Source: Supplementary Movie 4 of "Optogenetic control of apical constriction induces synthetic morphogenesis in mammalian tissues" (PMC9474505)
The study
The authors build OptoShroom3, a two-part, blue-light-dimerising version of Shroom3, a protein known to regulate apical constriction. They test what illuminating it does to cell and tissue shape in epithelial sheets and organoids.

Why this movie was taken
It looks at a group of cells and their surroundings in a confluent sheet of MDCK (canine kidney epithelial) cells stably expressing OptoShroom3, grown on a thick collagen gel, which is softer than glass. The grey signal is iRFP-CAAX, a plasma membrane label that shows cell outlines. One panel, a confocal slice at the apical level. A white rectangle marks the area stimulated with a 488 nm laser (about 35 by 35 µm, on average 12 cells, in the matching experiments). Images in these experiments were taken every 2 min; the printed clock reads 80 min at the end. Scale bar 20 µm.

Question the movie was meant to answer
Do cells inside or outside the illuminated area move or change shape during the recording, and if so where, when and in which direction?

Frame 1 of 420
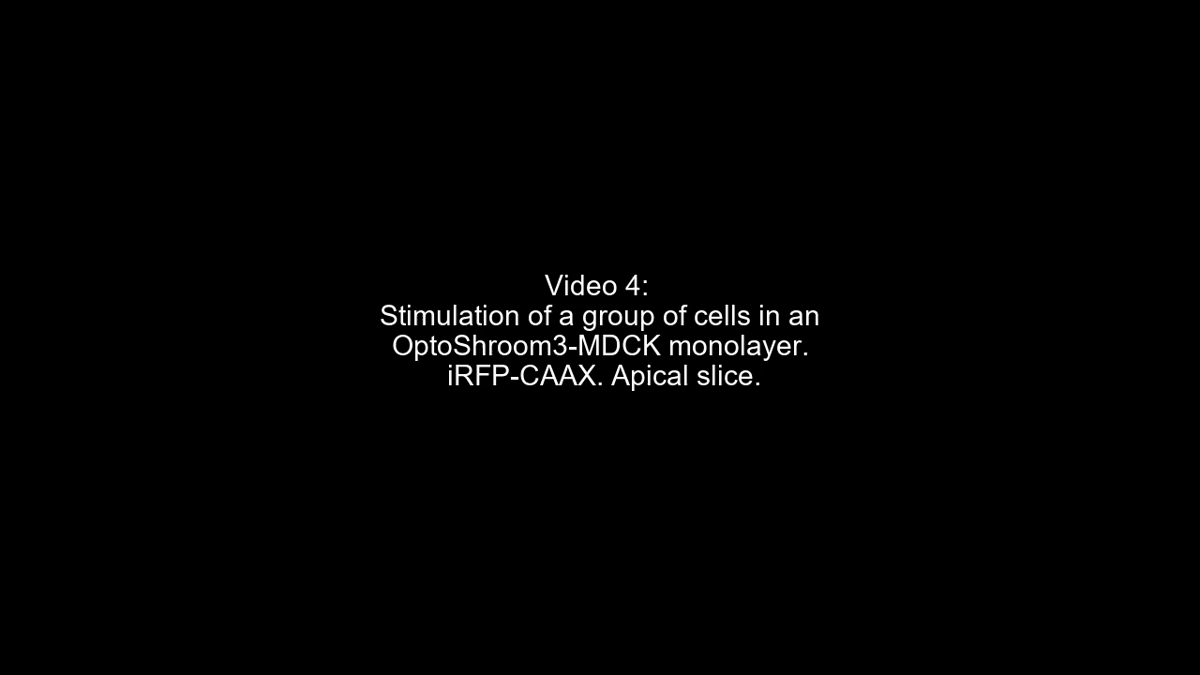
The system is a confluent sheet of MDCK kidney epithelial cells, each joined to its neighbours by apical junctions backed by a belt of actin and myosin II. In other epithelia, Shroom3 binds this apical actin and recruits Rho kinase, which activates myosin, so the belt tightens and the apex narrows. OptoShroom3 divides that job between two parts, presumably separating actin targeting from Rho kinase recruitment, so that blue light restores the link by bringing them together.

Because junctions couple the cells mechanically, a contracting group should pull on its unlit neighbours. How far they move depends on their own tension and on the anchorage beneath; the soft collagen gel should yield more than glass. The experiment therefore asks whether about a dozen illuminated cells shrink apically, whether surrounding cells are drawn in or stretched, and whether any change reverses if the light stops. iRFP-CAAX marks the membranes and is imaged in far-red light, which should leave the blue-light switch untouched.

The state of the tissue cannot be judged yet: this frame is only the title card, confirming an apical slice with a group of cells to be stimulated. Resting cell shapes and any spontaneous drift, the baseline for later changes, are still to be seen.

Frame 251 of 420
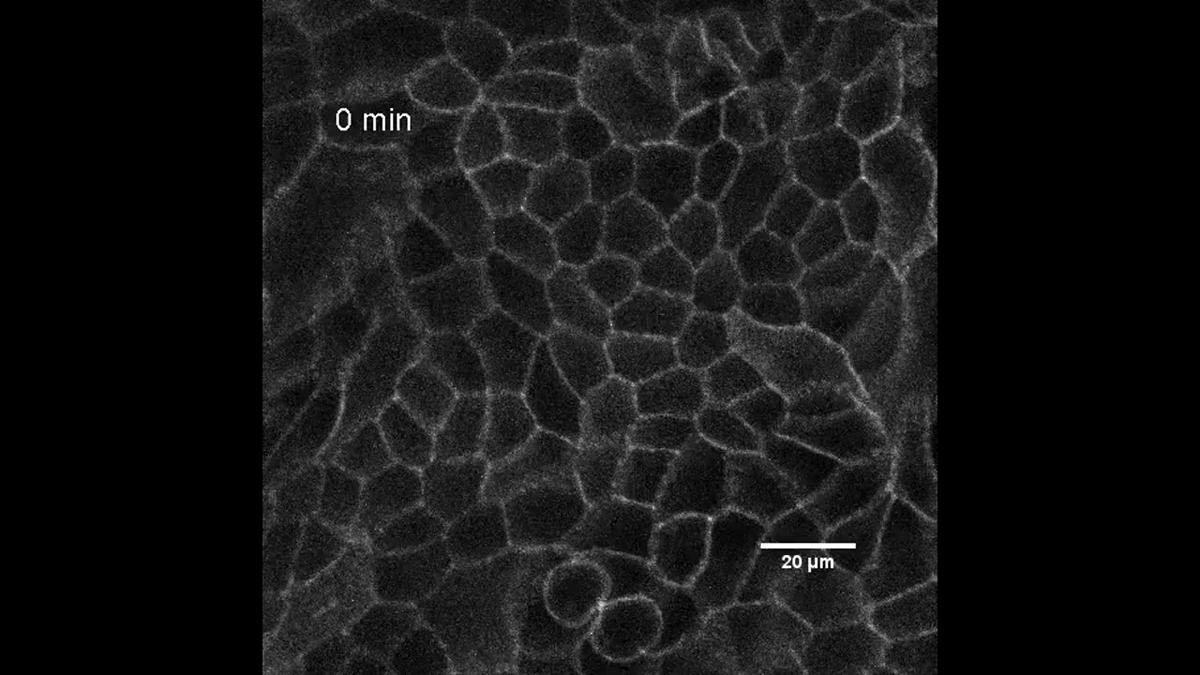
The sheet is now visible at 0 min, at rest as far as one image can show. No stimulation rectangle is drawn, so this is probably the state before light. The MDCK cells tile without gaps, and iRFP-CAAX outlines apices that are mostly polygonal with fairly straight borders. That is what one expects where neighbouring junctional belts pull against each other in rough balance, though shape alone cannot measure tension.

The baseline is uneven. Central cells have compact apices roughly 10–15 µm across, while some cells toward the edges are much broader or elongated. Such differences could reflect local crowding, unequal tension or a gently undulating sheet on the soft gel; blurred borders suggest that some membranes slope through the slice. Two adjoining round cells below the central group are possibly in, or just out of, division, an OptoShroom3-independent source of local movement. Drift and contraction cannot yet be judged.

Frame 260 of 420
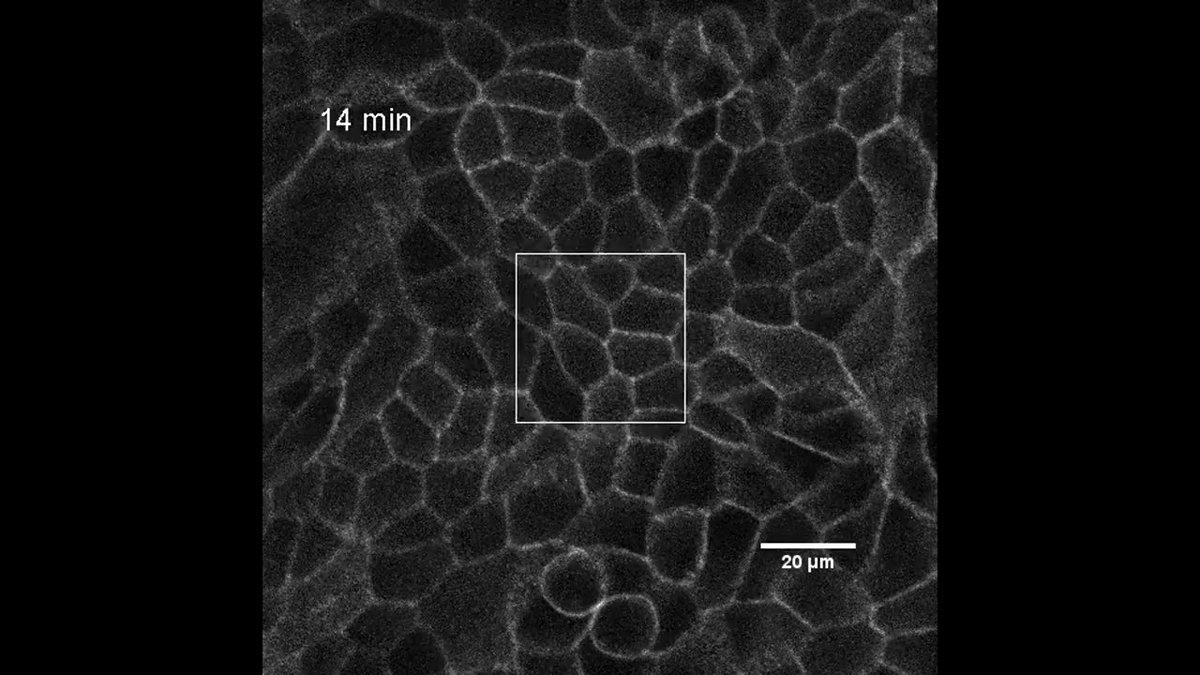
The illuminated MDCK cells have begun to pull, and neighbours on every side are starting to yield. Through 8 min, before the rectangle appears, junctions shift by only about 0.3 µm, so the resting sheet is close to mechanical balance. The rectangle is present at 10 min, when junctions have hardly moved; by 12 min the sheet is converging. By 14 min, neighbours have moved roughly 1–2 µm toward the rectangle on both flanks and below, and less above. Convergence from opposing sides rules out simple stage drift, although the displacements are still small.

Apical narrowing inside is slight but shared: ten apices lying mostly in the rectangle have each lost roughly 5–15% of their area, whereas apices farther away keep theirs. That fits OptoShroom3 dimerising within seconds to minutes, then Rho kinase activating myosin; neither step is visible here. Blurring of some membranes at the lower edge of the rectangle could mean that apices there are tilting. The two round cells remain rounded without visibly dividing.

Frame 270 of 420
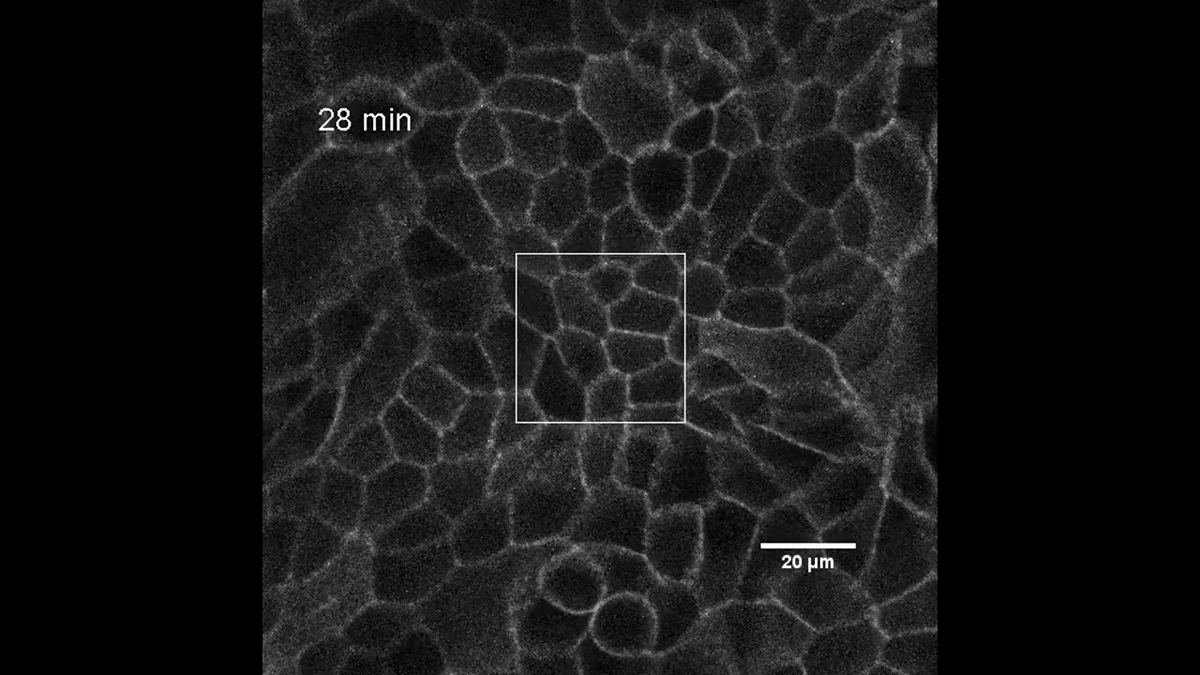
The illuminated cells are now very probably acting as a contractile patch that draws the surrounding epithelium inward. Between 14 and 28 min, junctions on both lateral flanks move about 1–2 µm toward the rectangle, and those above and below do much the same. The broad neighbour beside the patch extends its near end about 3 µm toward it. This convergence builds gradually, is largest just outside the patch and weakens farther away, as expected if tension passes through junctions while the collagen anchorage resists it; rigid drift cannot explain it.

Inside, every lit apex narrows, though unevenly: on average they fall from about 90% to 80% of their resting area, and a small apex near the upper edge reaches about two thirds. Uneven OptoShroom3 levels or myosin activation could explain the spread, but neither is imaged. The lit borders become slightly brighter, so wholesale sinking is unlikely; blurrier membranes just below the patch may be tilting. One unlit cell above rounds up, perhaps preparing to divide, which would be independent of the light.

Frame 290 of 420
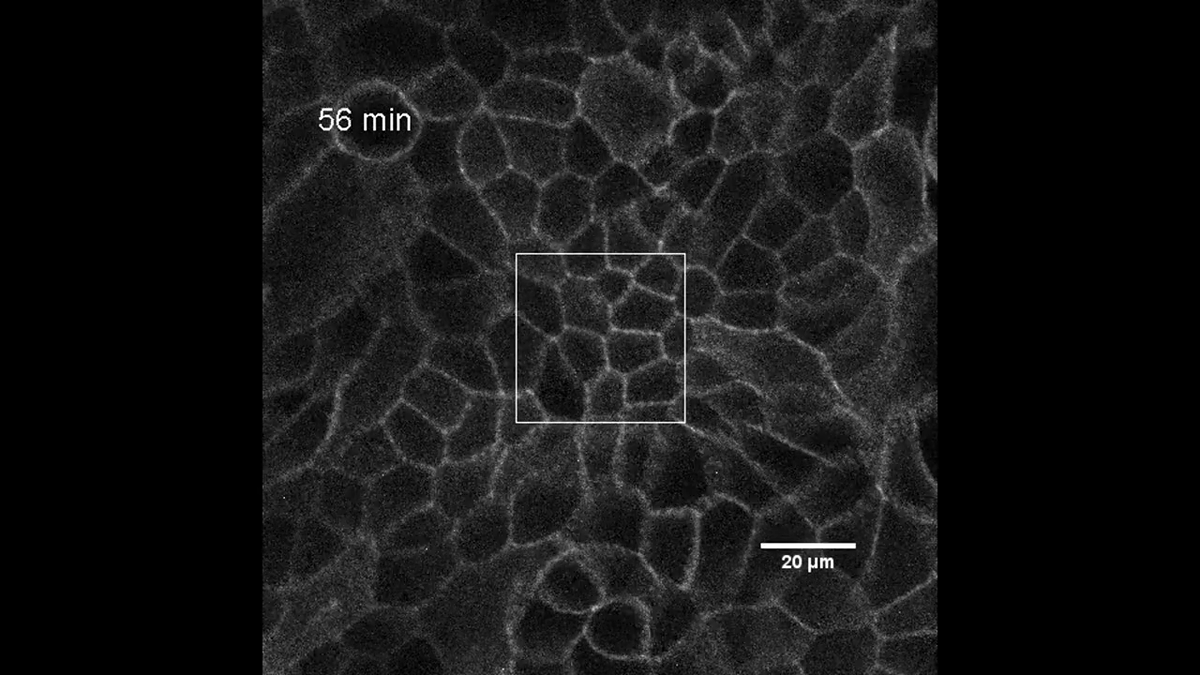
The illuminated patch keeps pulling on the sheet, but its gain levels off as the rectangle stays on. The broad neighbour's near end moves a little over 1 µm farther in, nearly all by about 44 min, then stays put; the opposite flank creeps roughly 1 µm and cells above edge in by 1–2 µm. Cells well below now barely move or drift slightly away, so the pull is not symmetrical. Inside, all ten lit apices narrow further, on average from about 80% to 70% of resting area, again mostly by 42 min, and the small upper one is down to about half. A plateau would fit OptoShroom3-driven myosin tension coming into balance with stretched neighbours and the anchored collagen, though no force is measured.

The rounded unlit cell above was indeed in mitosis: it pinches by 36–38 min and leaves two small daughters between their neighbours. Its cytokinesis probably contributes to junction movements just above the patch, making those weaker evidence for light-driven pull. Another distant cell has rounded by about 40 min and stays round, probably in mitosis too.

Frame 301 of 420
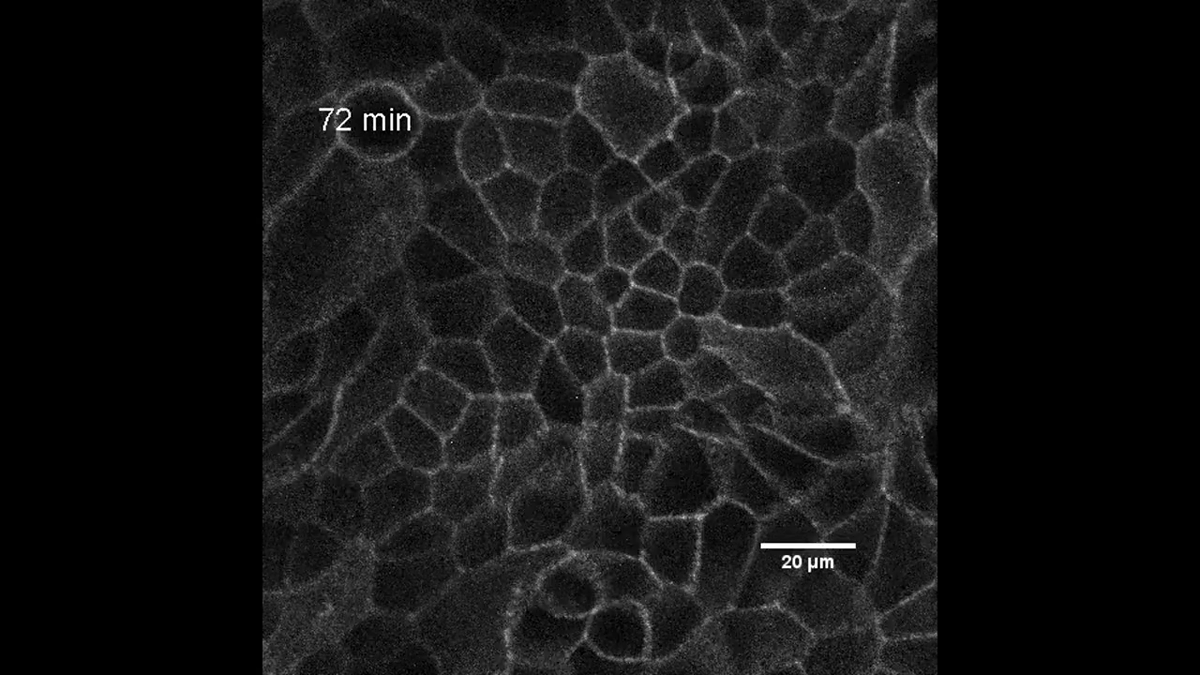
The stimulated patch loses its contractile hold once the light stops, letting the surrounding sheet recoil. The rectangle is still present at 68 min, with little net movement since 56 min, so the pull was still being held. It is gone by 70 min, when junctions have only just begun to yield, and by 72 min the broad neighbour's flank and the sheet on the other sides have each retreated by about 1 µm. The lit apices re-expand together, on average from about 70% to 76% of resting area; the small apex between the patch and the broad neighbour widens and rounds, and the small upper apex starts to reopen.

This timing strengthens the case for light-driven tension over growth or drift. Probably OptoShroom3's halves separate, Rho kinase leaves the apex and phosphatases switch myosin down, so stretched neighbours and collagen spring back. Borders above and below the patch sharpen, consistent with tilted apices flattening, though a focus shift could contribute.

The two lower round cells have flattened against each other and their neighbours without dividing, as fresh daughters respreading would.

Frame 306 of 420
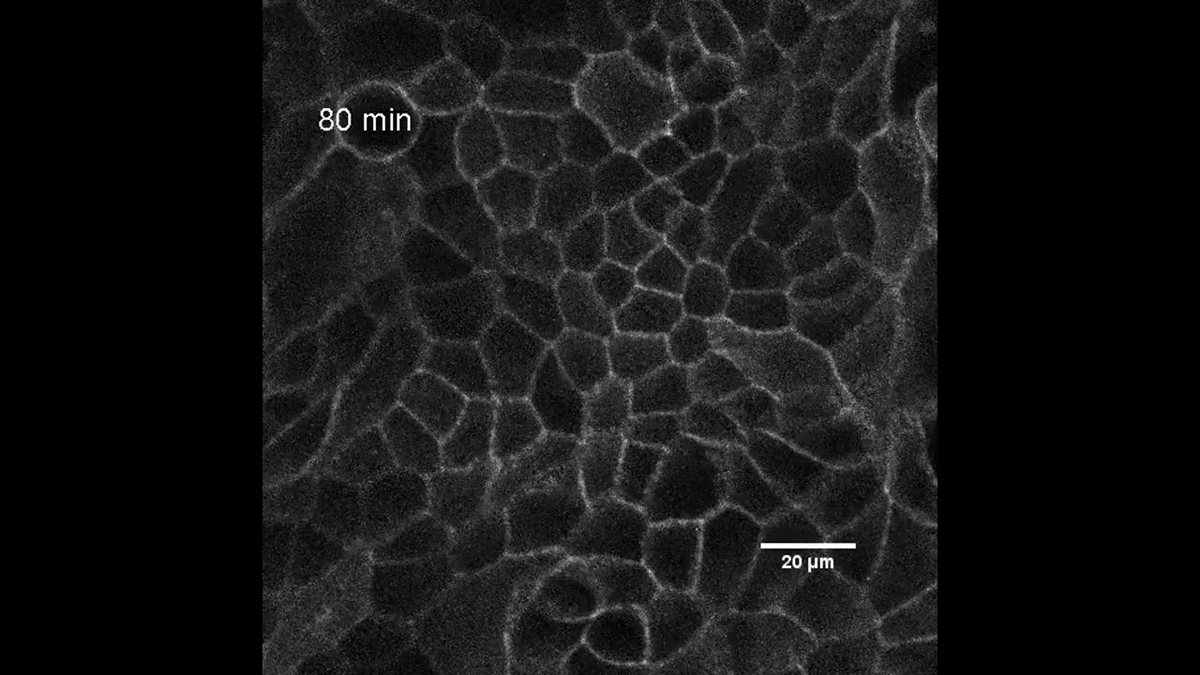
The former patch and its neighbours keep relaxing with the light off, so the recoil outlasts the first few minutes. From 72 to 80 min, the broad neighbour's near end retreats about another 2 µm, the opposite flank slips back up to about 1 µm, and junctions above and below also move outward by roughly 1–2 µm. Such spreading in opposing directions cannot be drift. Inside, every lit apex reopens, on average from about 76% to 84% of its resting area, and most strongly the small upper one.

Gradual release probably reflects the OptoShroom3 halves separating and myosin activity decaying over minutes, with viscous drag in cells and collagen slowing the elastic return. Borders just below the patch sharpen, making two cells distinguishable where one elongated outline had seemed to lie, so tilted apices are probably levelling, although focus may contribute.

The broad neighbour has recovered a little under half of its peak displacement; the rest could reflect remodelled junctions or unfinished relaxation. The two lower round cells remain undivided.

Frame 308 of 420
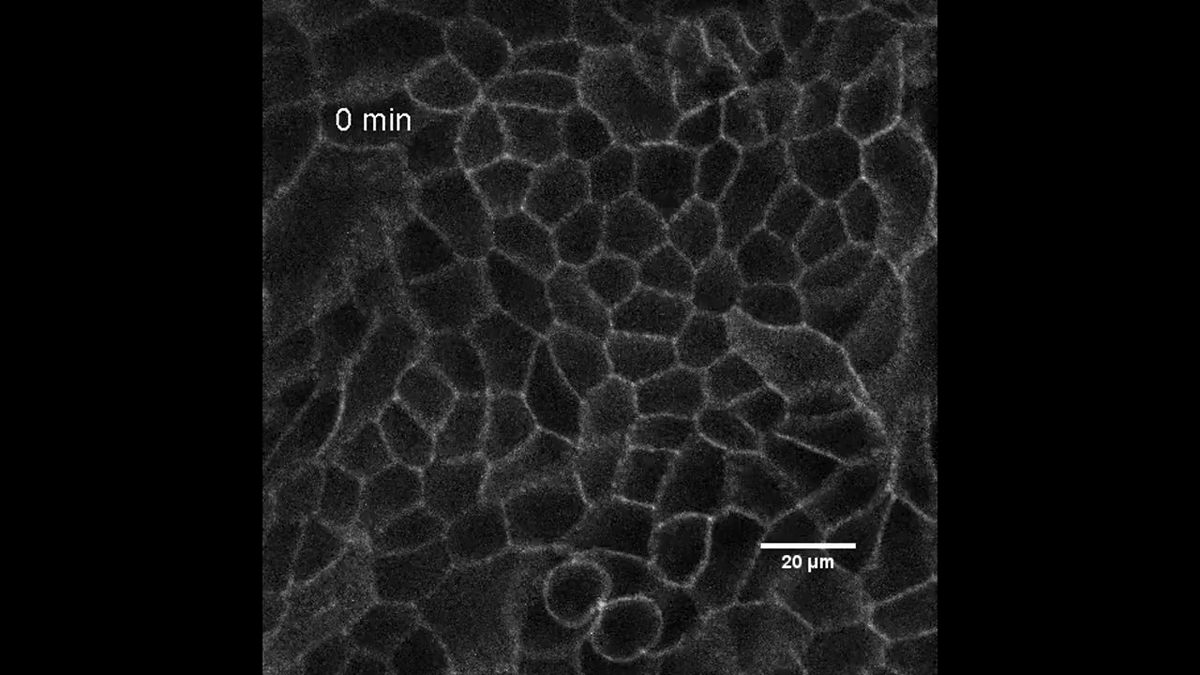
The clock has returned to 0 min, so the movie is replaying: the tissue did not snap back. Set against 80 min, this resting state shows that recovery was incomplete. The broad neighbour's near end is still about 4 µm closer to the patch at 80 min and opposite-flank junctions 1–2 µm, while many distant borders differ less, so drift alone is unlikely.

Inside the patch, the apices, including the central ones, are still smaller, by about 16% in area on average, and most are 10–15% narrower toward the broad neighbour. Residual myosin activity, remodelled junctions or yielded collagen could hold this deformation, or about 10 min without light was simply too short. Above, the added pair of daughters also rearranges contacts independently of light.

The two lower round cells are clearly less round by 80 min than here, as fresh daughters respreading would be, though their division was not seen.

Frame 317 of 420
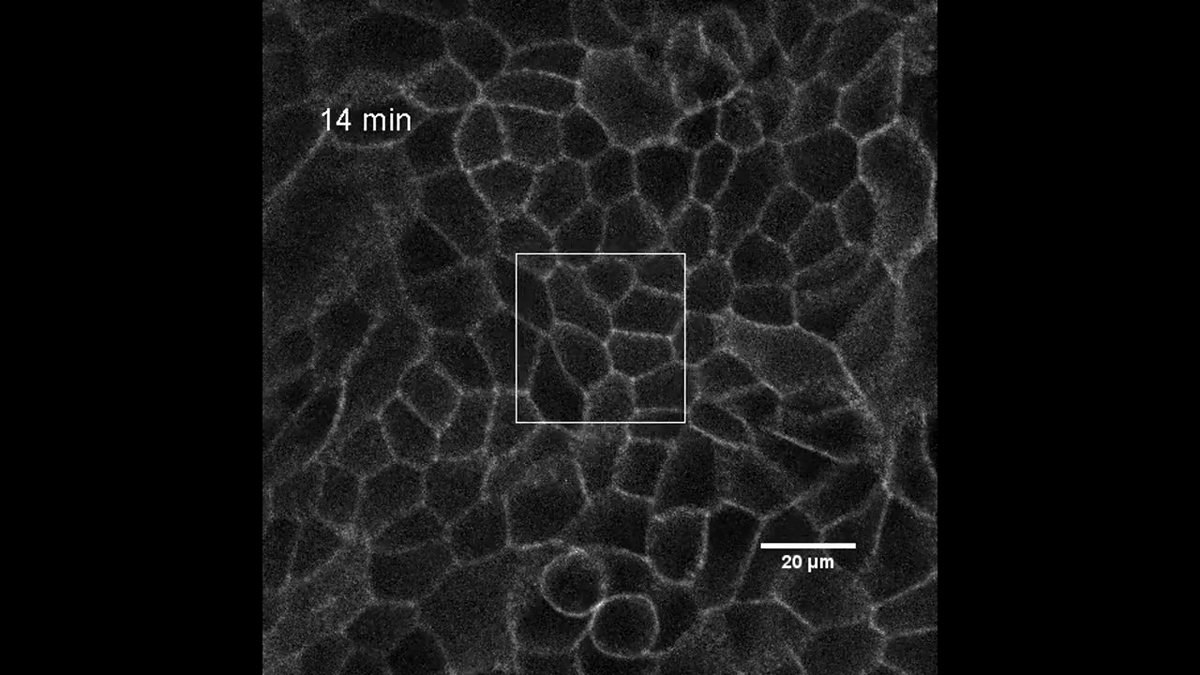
The illuminated patch starts to tighten within about two minutes of the light, and its neighbours yield. This is the same recording replayed, so it adds timing, not a second experiment. The rectangle is already present at 10 min, when junctions are still close to their 8 min positions; by 12 min movement is clear. By 14 min, the broad neighbour's near end has moved roughly 2 µm toward the patch, opposite-flank junctions about 1 µm inward, and borders below 1–2 µm closer. Because the motion follows light onset, pre-existing creep is a weaker explanation.

The narrowing is shared across the lit cells, whose apices are already about a tenth smaller. The small cell between the patch and the broad neighbour also narrows at mid-height, and its borders blur. Probably OptoShroom3 pairs quickly, and the slower steps are Rho kinase activating myosin and the junctions and collagen yielding. Blurring could mean tilting apices, though outlines also soften far away, so focus may contribute.

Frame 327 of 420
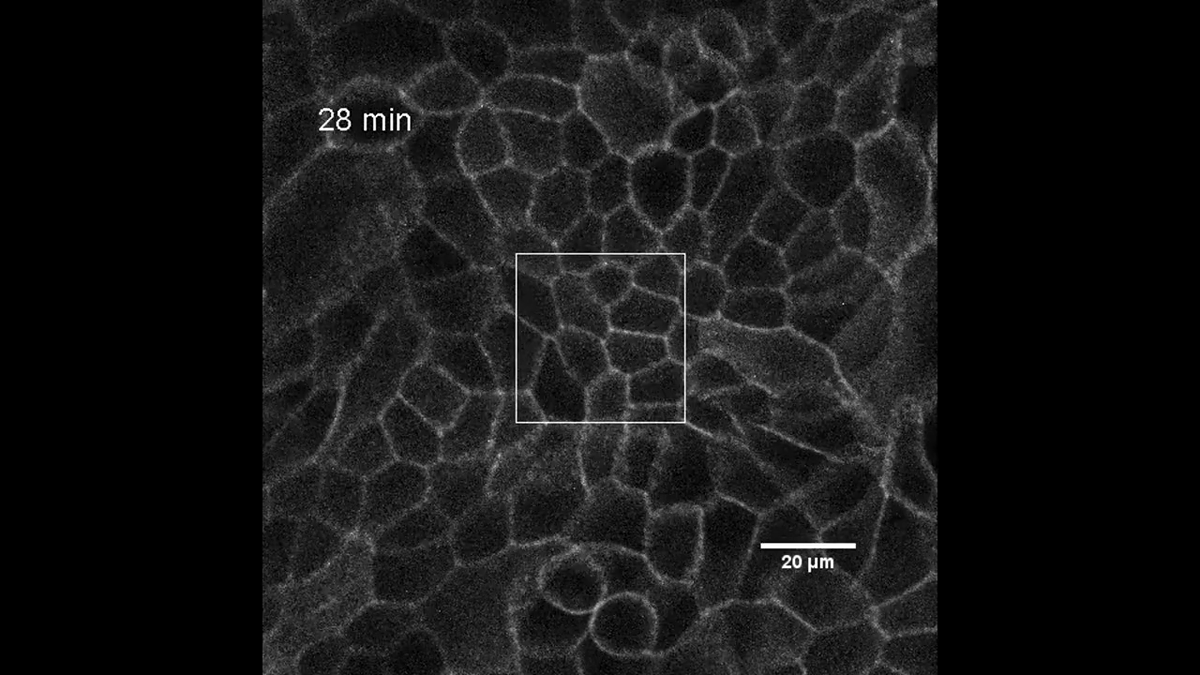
The lit MDCK cells act as contractile elements joined in series, so many small narrowings add up to a larger pull at the edge of the patch. This replays 14–28 min. Across the middle of the patch, each apex narrows only modestly, but the row as a whole shortens by roughly 3 µm (a little over 10%). The central cells keep their neighbours, so the shortening comes from shape change rather than cell rearrangement.

The broad neighbour's near end advances about 3 µm, a little faster at first. The small cell beside it loses about a third of its apical area, and the opposite flank moves in about 1–2 µm. Unequal stiffness or anchorage probably makes the broad neighbour's side yield more.

Since pairing of the OptoShroom3 halves should be fast, this slow, sustained approach more likely reflects myosin build-up and viscous resistance from cells and collagen. The cell rounding above also shifts local junctions.

